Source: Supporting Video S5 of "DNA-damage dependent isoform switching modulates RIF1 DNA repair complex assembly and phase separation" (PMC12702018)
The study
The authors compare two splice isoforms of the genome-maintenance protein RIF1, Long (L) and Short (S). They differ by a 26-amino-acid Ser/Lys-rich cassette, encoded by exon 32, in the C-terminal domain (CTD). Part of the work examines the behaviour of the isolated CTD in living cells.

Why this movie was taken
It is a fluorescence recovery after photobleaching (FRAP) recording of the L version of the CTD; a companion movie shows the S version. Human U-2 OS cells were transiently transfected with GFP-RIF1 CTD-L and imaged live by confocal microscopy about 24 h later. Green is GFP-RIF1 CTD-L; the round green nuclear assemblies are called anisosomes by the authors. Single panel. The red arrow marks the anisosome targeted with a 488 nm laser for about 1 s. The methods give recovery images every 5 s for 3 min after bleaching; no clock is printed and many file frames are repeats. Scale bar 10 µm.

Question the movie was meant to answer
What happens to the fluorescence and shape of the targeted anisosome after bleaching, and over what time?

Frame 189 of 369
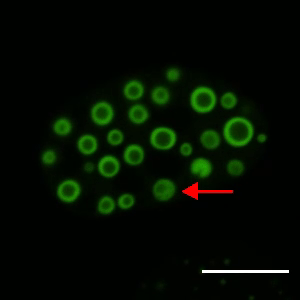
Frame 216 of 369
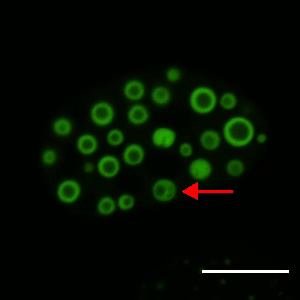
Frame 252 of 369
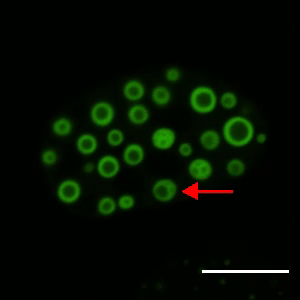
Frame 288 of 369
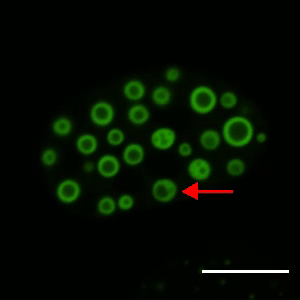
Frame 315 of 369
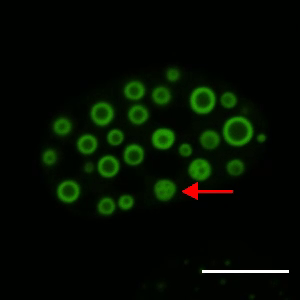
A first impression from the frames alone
Unbleached CTD-L anisosomes lose their core within one image, then rebuild a single-core shell over tens of seconds. Seen: each ring turns into a smaller, brighter, nearly even droplet between consecutive images (neighbour by frame 189, oval by 216, small body by 232). A notch or seam is visible in the two larger ones. Pockets then appear and end as one central core (oval by about frame 315, neighbour by 342). Inference: the shell ruptures, core material vents, surface tension closes the CTD-L liquid, and a core forms again. The fast loss and slow rebuilding resemble a relaxation oscillator. The shell-core architecture would then be a state that is continually regenerated, not a fixed end state. The background asks only about the targeted body and mentions no collapse of unbleached ones.

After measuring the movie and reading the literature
Hollow nuclear droplets burst, then hollow out again
In two cells imaged every 5 seconds, 13 of 38 hollow droplets made by a piece of the protein RIF1 and not targeted by the laser suddenly became smaller solid balls; most that could be followed then began to hollow out again, and two did it twice.

What cannot be settled comes first: these files contain no light-dose series, no z-stack at a collapse and no label for the core. The trigger and the fate of the core are untested.

The C-terminal domain of RIF1, tagged with GFP, forms hollow spherical bodies in the nucleus. Video S5 was taken to follow one bleached body, but 3 of 24 bodies that the laser did not target also change abruptly. Between images 5 s apart, each loses its dark core and becomes a smaller, brighter ball: the neighbour at frame 189, the oval body at 216, the small body at 225. Area falls 26, 22 and 13%, while section signal changes by about 5% or less. Other rings in the same images do not change and nothing drifts. The two larger bodies regain a single core in about 55-85 s; the small one only partly. The observation is real.

It recurs. In S4, the short isoform, 10 of 14 unbleached bodies collapse, 2 of them twice, 105-125 s apart. One is already a ball before the bleach pulse. In S3, a mutant long form sampled every 1.1 s, a nested body opens into a C with its inner body at the gap and closes in about 3-4 s, losing 41% of its area. That is the one event where opening is plainly seen. Rupture and closing of a liquid shell is the best reading.

The relaxation-oscillator idea is not established. 21 of 24 S5 bodies stay quiet, bodies do not swell first, off-centring does not predict collapse, and the simple shell-volume estimate does not balance. Light may raise the rate: the three S5 collapsers lie within about 6 µm of the target, and every informative movie is a FRAP recording.

The paper already says anisosomes undergo spontaneous cycles of closure and reopening, citing Video S2, and scores solid-ball and donut stages in bleached bodies. In what I read it does not count bystander collapses in the FRAP movies. That may matter: the bleached S5 body stays a ring for about 25 s, collapses, re-hollows and collapses again about 110 s later. Its "solid ball" may be the same event, so Fig. 7K,L would need the bystander rate as a control. This is inference from one body.

Growth-and-popping cycles are known for enzyme-digested DNA droplets. I rate this a counted case of a known kind, partly stated in the source.

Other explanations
1. Tilting or moving through the optical section. For: single-plane imaging, no z-stack; the section-signal rise in one S3 body. Against: near-constant section signal in all three S5 events, centroid shift under 1 px and unmoved neighbours, pockets afterwards, and the visible open C in S3. About 4%.

2. Light. For: all three S5 collapsers lie 34, 41 and 52 px (within about 6 µm) from the target, and the neighbour lost about 13% of its signal after the bleach; two S3 bodies next to the bleached one collapse together at frames 15-16; all three informative movies are FRAP recordings. Against the pulse: 1 S4 body had collapsed before it; S4 collapsers lie 32 to 110 px from the target; two near S5 bodies, at 22 and 46 px, did not collapse. Pulse as sole cause about 10%. Imaging or bleaching light raising the rate: about 45%, not separable here. Compatible with opening.

3. Fusion with another body. For: one S3 body fuses with a small one at frames 4-6 and collapses at 16. Against: no fusion seen at 3 of 3 S5 events. About 5% as a general cause.

4. Splicing, saturation or display. Against: unaffected neighbours in the same images, no nuclear saturation. Under 1%.

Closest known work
Nearest: PMC12702018 (source, opened): one sentence reports spontaneous closure and reopening cycles in the same system, probably the same behaviour. What is left as new: counts and timing in unbleached bystanders of the FRAP movies, the resolved opening in S3, and the possible confound of the solid-ball score.

PMC10275875 (opened, passages): DNA droplets cut by restriction enzymes show cycles of vacuole growth and popping with rapid deflation. Same class of cycle. Differs: in vitro, enzyme-driven, tens of minutes, swelling before popping, shrinking droplets.

PMC4756681 (abstract opening only): coacervates in an electric field show repetitive vacuolarisation and ejection; in vitro, externally powered.

PMC10582082 (abstract opening only): liquid spherical shells as a non-equilibrium steady state; bursting not checked.

PMC13553071 (opened, passages): TDP-43 2KQ anisosomes, rapid FRAP recovery and later fusion; no bursting in the passages returned.

PMC11465050 (opened, passages): hollow nuclear poly-PR condensates, low FRAP mobility; no collapse in the passages returned.

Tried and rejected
- Swelling before rupture: not found.
- Off-centring as predictor: inconsistent.
- Spherical shell-volume conservation: not met, 0.65-0.75 against 0.86-0.94. Blur of a thin shell, non-spherical shape or real loss could explain it; unresolved.
- Section-signal conservation in every body: one S3 body rises instead.
- Scoring closure cycles in S2: surface render hides cores.
- Isoform comparison: 10 of 14 unbleached bodies in S4, 3 of 24 in S5, one nucleus each, so no isoform claim. The Fisher test in a check was entered with 11 of 14 by mistake and is not used.
- First segmentation missed the small body; a check corrected it.
- S4 target c/r just after bleaching is unreliable (fixed threshold on a dim body).
- Not possible here: light-dose series, z-stacks at collapse, core label.

